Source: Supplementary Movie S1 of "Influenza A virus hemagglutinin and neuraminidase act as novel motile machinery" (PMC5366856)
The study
The authors put fluorescently labelled influenza A virus particles on glass coated with a receptor protein, and on cells, and film single particles to examine how the two viral surface proteins, hemagglutinin (binds sialic acid receptors) and neuraminidase (cleaves sialic acid), affect what the particles do.

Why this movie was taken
It is part of the basic description, with untreated virus of strain Aichi/2/68 (H3N2) and no cells present. The glass carries fixed fetuin, a sialic acid-bearing protein serving as receptor, mixed with albumin (standard coating 10% fetuin). Virus is labelled with the lipophilic dye R18, shown as white spots on black, and imaged by total internal reflection fluorescence microscopy, which shows only particles next to the glass. The green line is an overlay added by tracking software: the recorded positions of one particle. Single panel. Images were usually taken every 1 s, but the interval for this file is not stated; playback is 20× speed. No clock is printed. Scale bar 1 µm.

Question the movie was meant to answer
How do single virus particles behave over time on a surface with immobilised receptors?

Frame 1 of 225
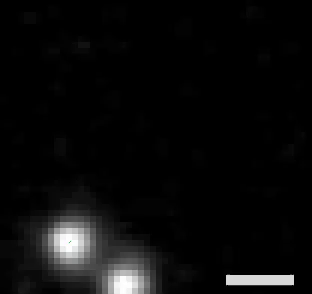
Two influenza A virions are held against the fetuin-coated glass, about 1 µm apart, each seen through the R18 in its lipid envelope. Evanescent illumination reaches only about 100-200 nm from the glass, so such bright, compact spots place both particles at the surface, most likely attached by hemagglutinin to the sialic acids of fetuin. Each spot's half-micron width reflects optical blur; virions are typically around 100 nm across, so shape and orientation cannot be read here.

From other work, a single hemagglutinin-sialic acid bond is weak and lasts briefly, and a virion stays attached because many bonds form at once in the contact patch. Neuraminidase on the same envelope cuts sialic acids off and removes binding sites. With fetuin fixed in place, receptors cannot diffuse along with the virus, and no cell motor or membrane can carry it. Any displacement must therefore come from thermal motion as bonds break and reform, possibly biased by receptor cleavage. The virus might stay locked, creep, hop or detach, and the movie tests which.

The tracked virion's recorded path is still only a speck within its own spot, so it has not measurably travelled. One frame cannot distinguish firm anchoring from motion about to begin; the neighbour offers a useful comparison.

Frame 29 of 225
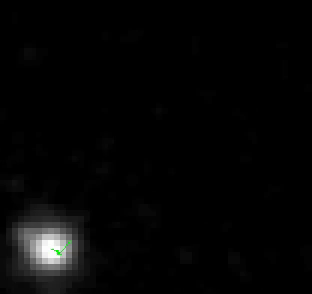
The tracked virion is not locked in place: it alternates rests with abrupt short displacements while staying at the glass. It sits still through frame 9, jumps about 0.17 µm by frame 10 and settles just over 0.2 µm from its start by frame 13, jitters within a small patch through frame 28, then moves another 0.1 µm or so in a different direction by frame 29. Its R18 signal stays bright, so it probably never fully lets go. A shift wider than a typical virion suggests that most of its hemagglutinin contacts were replaced, by rolling, sliding or a very brief hop, before new sialic acids held it again. Neuraminidase may have helped by thinning the receptors beneath it, but the movie cannot separate this from spontaneous bond breakage.

The neighbour stays bright through frame 5, is faint at frame 6 and gone by frame 7. Detachment is likely: a dim spot about 2 µm away appears in frame 6 alone, perhaps the same particle caught leaving, though it lay at the field's edge and may have moved out of view. At frame 29 a dim shoulder beside the tracked virion could be its next movement or a second particle.

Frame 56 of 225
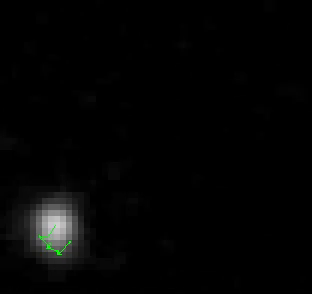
The virion repeats its stop-and-go pattern, and on leaving its rest it first doubles back. It jitters within a patch under 0.1 µm from about frame 30 to 47, presumably held by many hemagglutinin-sialic acid bonds that turn over without all failing together. It then steps about 0.18 µm in one frame at frame 48, pauses there through frame 51, slips back more than halfway toward its old resting place at frames 52-53, and returns by frame 54. By frame 56 it has turned and gone a further 0.3 µm or so.

During the rest, neuraminidase has probably been trimming sialic acids within reach, until too few bonds remained and thermal motion carried the virion off. Yet the slip backward shows that ground it had just covered could still hold it, so any receptor depletion is incomplete and does not impose a one-way path. Its dimmer, slightly elongated R18 signal at frame 56 suggests looser contact or movement during the exposure, though bleaching could contribute.

The shoulder at frame 29 was gone one frame later while the virion stayed nearby, so a second, briefly visiting particle is likelier than its next step.

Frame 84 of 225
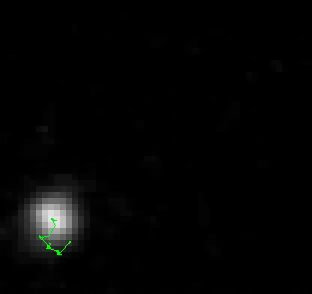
The virion has re-anchored and now makes its longest rest so far. It finishes its run with a step of under 0.1 µm by frame 57, then stays within a patch under 0.1 µm through frame 84. Many hemagglutinin-sialic acid bonds must be sharing the hold here, since fetuin cannot move with it. The longer stay may reflect a locally richer patch of fetuin among the albumin, or simply chance in when enough bonds fail together. If neuraminidase is trimming receptors beneath it, that has not yet freed the particle.

The R18 signal recovered by frame 57, so bleaching did not cause the dimming at frame 56. Dips of similar depth, for example at frames 59 and 73, come without displacement, so dimming alone is weak evidence for loosened contact. The virion remains on ground it had not visited, but its curving path leaves it only about 0.4 µm from its start, showing no sustained direction.

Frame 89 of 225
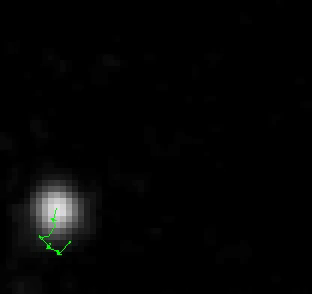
The virion breaks out of its longest rest in one abrupt step. It holds the same spot through frame 88, then by frame 89 lies roughly 0.15 µm away, about 0.5 µm from its start. There is no visible creep beforehand, which fits a multivalent hold: hemagglutinin-sialic acid bonds can turn over individually without moving the particle until, by chance or through receptor loss, too few remain at once. A step wider than a typical virion means most of its contacts have probably been exchanged, by a quick roll or a short hop near the glass too brief to catch here.

The R18 signal is as bright after the step as just before it, so the particle is still at the surface, though one frame cannot show that it has re-anchored. It again moves onto unvisited ground, roughly continuing its earlier heading. That suits neuraminidase having depleted the sites behind it, but a random step could do the same.

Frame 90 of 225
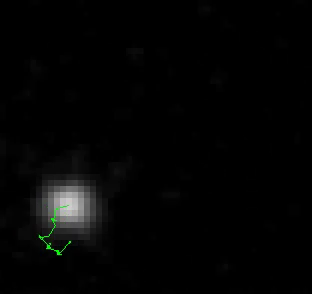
The virion is still on the move: its stop at frame 89 was not a new anchorage, because by frame 90 it has shifted again by about 0.18 µm. Two similar steps in consecutive frames, after a rest of more than 25, suggest that once the multivalent hold failed, the particle formed only a few hemagglutinin-sialic acid bonds at the intermediate site. With so few bonds, thermal motion could dislodge it again quickly. Its R18 spot is dimmer and a little broader but clearly present, which fits a loosely held particle or movement during the exposure, and the virion has not left the surface.

The second step turns by about 60°, so the heading noted at frame 89 did not persist, and the virion is no farther from its start, still about 0.5 µm. It again lands on unvisited ground. Neuraminidase removing receptors behind it would discourage backtracking without dictating a straight course, but a random turn explains this equally well.

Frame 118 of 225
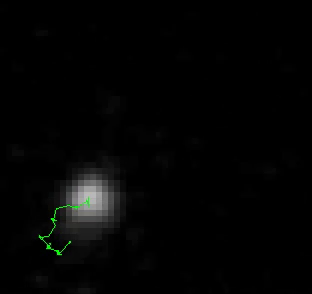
The virion re-anchors, holds through most of this interval, then lets go again. A further step of about 0.1 µm brings it to rest by frame 91, with a bright, compact R18 spot, and it stays within a patch under 0.1 µm through frame 112. The run that began at frame 89 therefore ended once enough hemagglutinin-sialic acid bonds had formed.

It starts to edge away at frame 113 and by frame 118 has moved almost 0.25 µm, to about 0.7 µm from its start. Here its path swings back and forth by roughly 0.1 µm, wider than in the rests, as if a few bonds tether it loosely, although a dimmer spot is also located less precisely. The R18 signal gave no clear warning: it fluctuates as much during the rest as just before the departure, and is lowest once the virion is already moving.

The ground is again new, as receptor removal by neuraminidase would favour, but the local back-and-forth shows that single steps can still reverse.

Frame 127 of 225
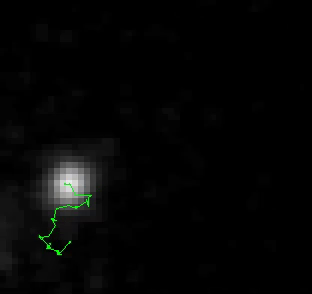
The virion leaves its loose site, doubles back alongside its earlier path and catches again on new ground. After a small shift by frame 119, it covers about 0.35 µm in two steps by frame 121, adds about 0.1 µm by frame 122, then barely moves through frame 127. Few hemagglutinin-sialic acid bonds probably held it at the loose site, so it escaped quickly. The present hold is too recent to call firm.

Its first large step reverses its heading yet passes roughly 0.15 µm beside its previous long resting place rather than over it. Neuraminidase would reach only sialic acids near the virion, so stripped sites could lie next to usable receptors. This avoidance fits depletion but could be chance.

The R18 signal is bright just before departure and dimmest around frames 123-124, when the virion has nearly stopped, so dimming does not reliably precede release. The virion is now about 0.85 µm from its start. At frame 127 a hazy signal appears at the field's edge about 1 µm away, probably another virion near the glass.

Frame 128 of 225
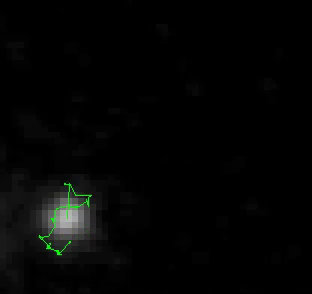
The virion's hold at frame 127 proves brief: by frame 128 it has jumped back about 0.5 µm, the largest displacement between consecutive frames so far. Too few hemagglutinin-sialic acid bonds had probably formed there to resist thermal motion. A move several virion widths long suggests that nearly all contacts were released, by a hop close to the glass or fast rolling, though the movement itself was not resolved. The R18 spot is dimmer but just as compact, so the particle remains near the surface, perhaps loosely held. The hazy second signal still lies about 1 µm away, so other virions are near, but nothing shows that the tracked one was exchanged for another.

The jump carries the virion across its own earlier path, to within about 0.35 µm of its start, so the outward drift was not sustained. It crosses a stretch travelled quickly, where neuraminidase had little time to cut receptors, and lands between old resting sites rather than on one. Local depletion therefore remains possible, but it does not prevent the virion from turning back, and a random hop explains this equally well.

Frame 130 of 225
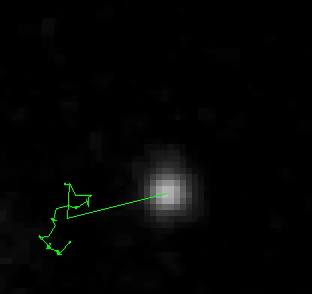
The virion almost certainly lets go of its sialic acids altogether and rebinds far away. Frame 129 merely repeats frame 128, so a displacement of about 1.5 µm, three times its previous largest jump, falls between two successive distinct images, and no spot remains at the old site. A free particle of about 100 nm would diffuse this far in well under a second, so a short excursion through the fluid followed by recapture is likelier than rolling bond by bond; the excursion itself is not resolved. A residual flow could also have carried it.

The R18 spot is as bright and as compact as at frame 128, so the virion is back at the glass, although one frame cannot show a firm hold. The tracker could instead have linked one virion's departure to another's arrival, and the hazy second signal beside the old site also fades at this moment; but the timing and matching brightness of the tracked spot favour a single particle. The hop puts it over 1 µm from its earlier ground, where its neuraminidase has not yet acted.

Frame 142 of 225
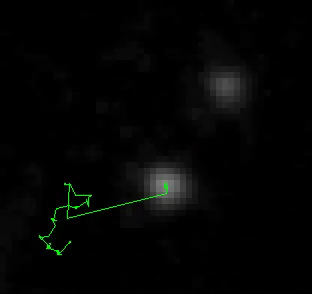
The virion holds the site it reached by the long jump, which confirms that it was recaptured at the glass. It settles by about 0.15 µm between frames 130 and 132, then jitters within roughly 0.1 µm through frame 142. Its R18 spot brightens to a peak near frame 136, which would fit the envelope being drawn closer to the glass as more hemagglutinins engage sialic acids, although ordinary intensity fluctuation could do the same.

At frame 142 the virion's signal drops to a little over half its frame 140 level, and a dimmer spot appears about 1.7 µm away, where nothing was visible at frame 140. A second virion may have landed there by chance. However, the two signals together roughly match the single earlier one, so the tracked virion may instead have hopped during the exposure and been recorded at both sites. If so, its many bonds failed together again. Later frames should decide: one spot remaining at the new site would support a hop, while two persisting would mean a new arrival.

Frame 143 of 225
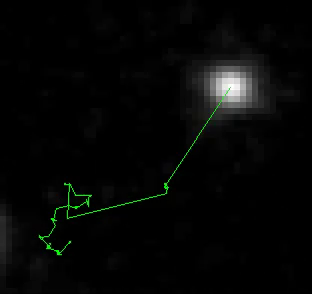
The virion has hopped again. Frame 143 shows a single bright R18 spot about 1.7 µm from the last resting site, and that site is now empty. This is the outcome that favours a hop over a second virion landing, so the paired dim spots at frame 142 were most likely one particle recorded at both places, either because it moved during the exposure or because the movie file blends adjacent images.

With no streak joining the sites, the virion probably released all its hemagglutinin-sialic acid bonds, crossed quickly through the fluid and was recaptured; crawling would take longer and leave intermediate positions. Its compact, bright signal places it close to the glass, though how firmly it is held is not yet known. The two long hops differ in direction by about 40°, which argues weakly against a steady flow. Neuraminidase may have weakened the previous hold, but chance bond failure would also suffice. The virion is now over 3 µm from its start, mostly through these two hops.

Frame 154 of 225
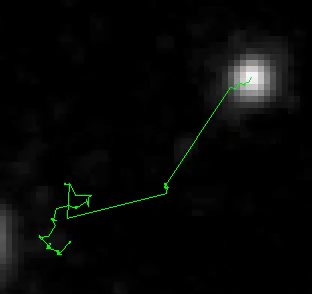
The virion is held at its new site but not fixed: it now creeps rather than hops. It moves about 0.35 µm in 11 frames through steps of roughly 0.1 µm or less, with pauses between frames 145 and 147 and again around 149 to 152. Its R18 spot stays bright and compact throughout, so it probably keeps hemagglutinin contacts while some bonds break and others form further along, as in rolling or sliding. This contrasts with the two preceding hops.

The small steps zigzag but rarely reverse, carrying the virion steadily onto unused ground. Neuraminidase removing sialic acids behind it could produce such a bias, and this is the clearest stretch of steady advance so far, though a few random steps or weak flow remain possible.

A dim particle at the field's edge, about 1 µm from the tracked virion's start, brightens unevenly. It may be the lost neighbour, which would make permanent detachment less certain, or a new arrival.

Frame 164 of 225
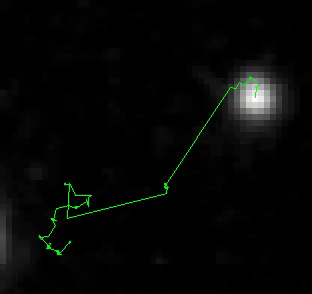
The virion pauses, then resumes creeping on a new course, still without leaving the glass. It holds its spot through frame 157, begins to move by frame 159, and has shifted about 0.15 µm by frame 161. After a brief stop through frame 162 it moves another 0.15 µm or so by frame 164. Its R18 spot stays bright and compact, which fits partial turnover of hemagglutinin-sialic acid bonds, with enough contacts always kept to prevent another long hop.

The path bends by more than 90° from the steady advance noted at frame 154. That argues against a constant flow and shows the heading was not fixed. Yet the virion curves around onto unvisited ground instead of retracing its steps, as expected if its neuraminidase has stripped receptors behind it; a random walk of so few steps could do the same.

The dim particle at the field's edge persists, so it is probably bound too, though its identity remains unresolved.

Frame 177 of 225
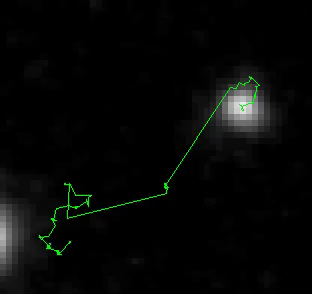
The virion keeps creeping in short bouts, and its course now curls into a hook. It rests through frame 166, edges less than 0.1 µm further by frame 168, then turns roughly 80° and covers about 0.2 µm by frame 171. From there it only jitters within about 0.1 µm through frame 177. Its R18 spot stays compact and fairly bright, so some hemagglutinin-sialic acid bonds probably persisted while others were exchanged, and enough have formed to hold it again.

The hook brings the virion back toward the site where its second long hop ended, yet it stays about 0.3 µm from that track. Neuraminidase-stripped receptors along the old path could discourage crossing, but a short random walk can also bend this way.

The particle at the field's edge is markedly brighter by frame 177. It may have moved into view or closer to the glass, or another virion may have landed there, so it need not be firmly fixed.

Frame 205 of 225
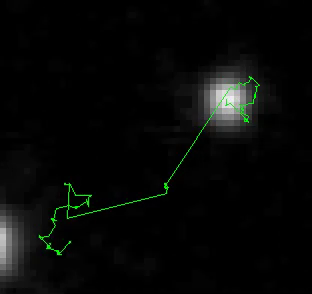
The virion slips, rests, then breaks away in one jump and partly doubles back. It keeps its place through about frame 182, shifts nearly 0.2 µm by frame 186, and jitters within a patch under 0.1 µm through frame 197, where enough hemagglutinin-sialic acid bonds must have formed to hold it. At frame 198 it moves about 0.33 µm in a single frame, well beyond its recent creeping steps, so most contacts were probably exchanged by fast rolling or a brief hop. It settles at once, staying within a small patch through frame 204 and shifting under 0.1 µm by frame 205, with its R18 spot still compact and bright.

This move roughly reverses the preceding slip and cuts across the path just used, so neuraminidase has not made that ground a barrier. The virion nevertheless stops inside its hook, about 0.2 µm from earlier resting places. Incomplete local receptor depletion allows this, but so does a random walk; crossing its own path weakens the case for strict self-avoidance.

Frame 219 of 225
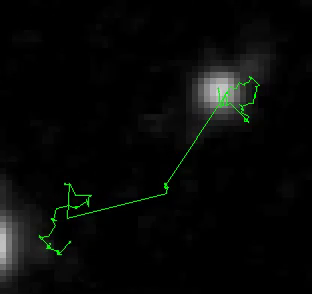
The virion stays bound but now swings back and forth, as if held by a loose tether rather than creeping onward. It drifts about 0.1 µm by frame 210, reverses by roughly 0.2 µm by frame 212, barely moves through frame 214, then swings about 0.25 µm the other way by frame 217 and stops. Its R18 spot stays compact, dimming only at frame 219, so some hemagglutinin-sialic acid bonds probably hold throughout while the rest are exchanged.

These near-parallel swings lie beside one another and bring the virion within about 0.1 µm of where its second long hop landed. Neuraminidase therefore leaves enough sialic acids there for reuse, perhaps because that first visit was short. This again argues against strict self-avoidance.

Faint spots appear elsewhere at frames 212 and 214 and do not last, probably other virions touching the glass without catching. Free particles nearby make a mistaken link at the long hops conceivable, though these are much dimmer than the tracked one.

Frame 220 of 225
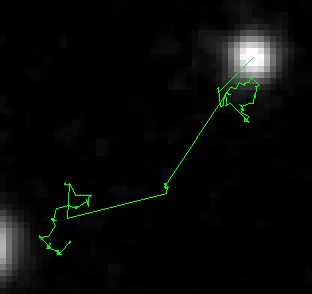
The virion breaks off its tethered swinging and jumps about 0.7 µm in one frame, its largest displacement since the two long hops. Most or all hemagglutinin-sialic acid bonds probably failed together, and the particle crossed through the fluid before rebinding; creeping at its earlier pace would have taken many frames. The old site is empty and the R18 spot is compact and brighter than before, so the virion is again close to the glass, though one frame cannot show how firmly.

Faint signal already lay near the landing site at frame 219, so the dimming there may have been the start of this hop, recorded at both places as at frame 142, rather than loosening alone.

The virion lands about 0.3 µm beyond its creeping path, on unused ground. Receptor depletion by neuraminidase could have promoted escape after that long local stay, but chance failure suffices. This jump runs nearly parallel to the second long hop, so weak flow carrying the detached particle deserves more weight than I gave it.

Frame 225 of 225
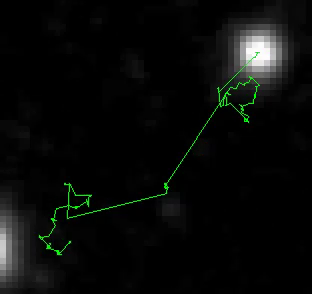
The virion has been recaptured: after its jump it stays within about 0.1 µm through frame 225, only edging slightly onward. Its R18 spot remains bright and compact, so new hemagglutinin-sialic acid bonds probably hold it close to the glass, though five frames cannot show whether this will become a long rest or another brief stop. A faint spot near the site between the two long hops at frame 225 may be another virion touching down.

Over the whole movie, this particle alternates rests, short creeping steps and rare long hops on fetuin that cannot move with it, with several jumps of intermediate length between the extremes. It ends roughly 4 µm from its start, mostly through three hops, so net distance says little about bound movement. Turnover of many weak bonds explains the stop-and-go pattern. Whether neuraminidase promotes release or biases direction cannot be read from this one particle; inhibiting it and following many particles would test that, along with a control for flow.

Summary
An influenza A virion stays on fixed fetuin through many weak, short-lived hemagglutinin-sialic acid bonds. Thermal motion shifts it when too few hold at once, and neuraminidase can remove receptors within reach. Because the interval between images is not stated, I give times as frames.

Through frame 127 the tracked virion alternated rests, the longest from frame 57 to 88, with steps of roughly 0.1-0.25 µm, ending 0.85 µm from its start. It jumped back 0.5 µm at frame 128, then 1.5 µm by frame 130, between two successive distinct images. There it was held until a 1.7 µm hop at frames 142-143. From 143 to 205 it moved mostly by creeping, apart from a 0.33 µm jump at frame 198, swung back and forth through frame 217, hopped 0.7 µm at frame 220 and was recaptured. It ended about 4 µm from its start, still bright in R18. A neighbour disappeared by frame 7, through detachment or by leaving the field.

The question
On immobilised receptors, this virion is neither locked in place nor steadily moving. It rests (frames 57-88, 91-112), creeps in short steps (143-154, 158-171) and occasionally hops far (128-130, 142-143, 219-220), and is recaptured each time. Since fetuin is fixed, changing contacts must account for the bound movement.

The movie answers the question partly. The stop-and-go behaviour is clear for one particle, but one track cannot show how common it is, and a tracking mislink at frames 128-130 is not fully excluded. Hemagglutinin bond turnover cannot be separated from receptor cleavage in this movie alone. The study's companion recording with the neuraminidase inhibitor zanamivir is informative: the particles that could be followed separately stayed within about 0.15 µm for as long as they were tracked, so neuraminidase activity appears necessary for sustained movement. Independent work likewise found nearly irreversible binding without neuraminidase activity and rolling with it (PMC6107293). The unstated interval prevents reliable speeds.

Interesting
1. Most frame-to-frame displacements are tiny and a few are very long, with jumps of 0.24, 0.33, 0.5 and 0.7 µm between. Published work describes Aichi/2/68 as combining gradual crawling with rare rapid gliding, divided at about 0.2 µm per second (PMC5752937). Partial and complete bond failure could underlie them, but this track has too few large steps to show two distinct classes. Faster imaging and step-length distributions at several fetuin densities and partial inhibitor doses would test this.

2. The early path mostly covered new ground, yet the virion stepped back along it at frames 52-53, crossed it at frame 128 and returned near earlier sites at 200-217. Receptor depletion might leave a patchy, incomplete memory; confidence is low, as chance suffices. Compare turning angles and revisits across many tracks at graded neuraminidase activity, and map remaining sialic acid with a lectin.

3. The three longest hops all pointed within about 45° of each other, although the jumps at frames 128 and 198 pointed elsewhere; the swings at frames 210-217 were nearly parallel. Weak flow could align hops; an elongated virion or uneven hemagglutinin and neuraminidase could align swings. Both are speculative. Inert tracer beads would reveal flow, and super-resolution imaging of the surface proteins could test the second.

